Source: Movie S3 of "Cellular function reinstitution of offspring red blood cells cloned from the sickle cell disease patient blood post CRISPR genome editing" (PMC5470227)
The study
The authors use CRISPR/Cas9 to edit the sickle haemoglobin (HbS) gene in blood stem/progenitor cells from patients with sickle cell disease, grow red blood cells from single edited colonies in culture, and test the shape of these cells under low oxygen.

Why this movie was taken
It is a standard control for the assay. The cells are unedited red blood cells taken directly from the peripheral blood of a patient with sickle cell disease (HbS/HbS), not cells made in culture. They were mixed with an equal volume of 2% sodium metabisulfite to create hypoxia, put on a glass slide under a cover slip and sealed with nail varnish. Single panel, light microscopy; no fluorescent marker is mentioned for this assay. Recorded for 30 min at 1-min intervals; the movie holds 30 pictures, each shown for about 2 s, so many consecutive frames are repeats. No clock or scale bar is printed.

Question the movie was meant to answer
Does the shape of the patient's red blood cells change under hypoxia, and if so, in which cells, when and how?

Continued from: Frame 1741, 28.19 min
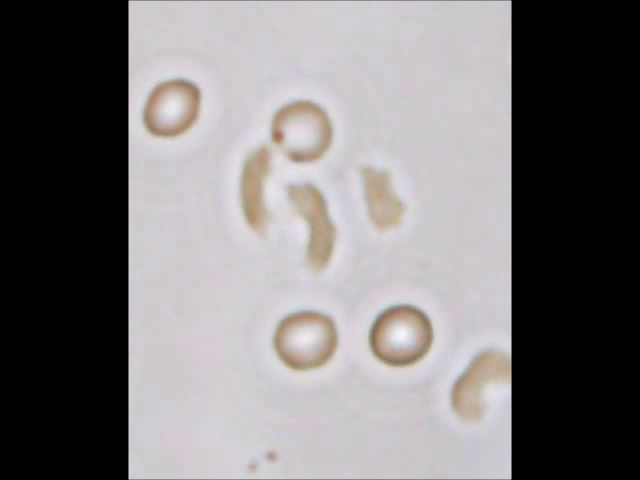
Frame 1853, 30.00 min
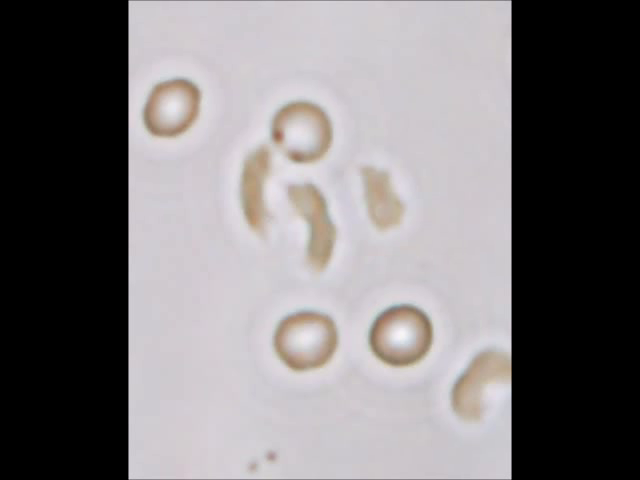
No red cell sickles or recovers between 28.2 and 30.0 min, so the recording ends with four sickled cells and four discs. Compared with about 3 min, the outer-left disc's blunt corner now stands out by roughly 2-3% of its radius more, and the lower disc farther from the edge crescent has a rim about 1-2% flatter. This drift accumulated slowly rather than in the last step. Sparse HbS fibres could be pressing on both membranes, but slow tilting or adhesion to the glass is as likely, and both cells keep broad pale centres.

Three of the seven original cells therefore sickled on camera, two between about 1.0 and 1.9 min and one between 7.8 and 8.8 min, each within about one recording step and without later recovery. This pattern fits a variable nucleation delay, then explosive fibre growth and a locked network. The remaining discs probably have longer delays or too little polymer to deform them. Fetal haemoglobin, HbS concentration and local oxygen were not measured, and 30 min of observation cannot show that these cells would never sickle.

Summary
Deoxygenated HbS assembles into stiff fibres after a delay that, from other work, depends steeply on HbS concentration and fetal haemoglobin (PMC7334536). The fibres can then push a red cell out of its disc shape. At 0 min, six of seven cells are pale-centred discs and one is small and pointed. By about 1 min a crescent-shaped cell lies beside the upper disc; its conversion was not seen. The central disc already tapers at about 1 min, and by 1.9 min it is a bent rod and the edge disc a thick crescent. The small cell keeps its form at 7.8 min, then is angular and uniformly absorbing by 8.75 min. Each conversion fits within about one recording step, which suggests explosive fibre growth after nucleation. No sickled cell recovers by 30 min, as expected for a locked fibre network under continued hypoxia. Four discs keep their pale centres, two of them with slightly angular rims.

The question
Yes, some of these cells change shape after metabisulfite treatment. The central and edge discs sickle between about 1.0 and 1.9 min and the small pointed cell between 7.8 and 8.75 min, each abruptly and without recovery; compare 0 with 9.72 min. Four discs remain unsickled at 19.44, 24.30 and 30.00 min. The movie answers clearly that shape changes, and when and how in the three tracked cells. It answers only partly which cells respond, because composition and local oxygen were not measured, few cells are in view, and the crescent's origin was missed. There is no untreated control in this movie. In the same paper's Movie S1, edited cells carrying HbA and HbS do not sickle during the 30 min assay, while in Movie S2 two of three unedited cultured cells sickle by about 2 min. This supports HbS polymerization as the cause rather than metabisulfite alone.

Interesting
First, the response is nearly all-or-none, with widely spread onset. The four discs may have long delays, much fetal haemoglobin or low HbS concentration, or be transfused HbA cells. Cultured sickle cells also respond only in part, about half within 30 min (PMC3832362). The split is certain in this field, its cause unknown. Staining the same cells for HbF and HbA after imaging, with oxygen measured, would test this.

Second, the upper disc carries a dark spot by 1 min that moves toward the rim by about 2-3 min and darkens until about 8 min. A faint speck in the pale centre at 0 min may be the same object, so a rolled disc with an inclusion or adherent particle is my mild preference. The spotted disc could instead be a newcomer, and the crescent the original disc, giving a fourth conversion. Recording every second through the first minute, then staining for DNA, iron and platelets, would separate these.

Third, the outer-left and one lower disc become slightly more angular over the recording, by about 1-3% of the radius, with step-to-step changes too small to interpret. Sparse fibres are possible, but the non-sickling edited cells in Movie S1 drift in outline by a similar amount, so slow tilting, adhesion or another effect of the preparation is enough to explain it. Polarization imaging, followed by reoxygenation, could distinguish fibres from tilting.

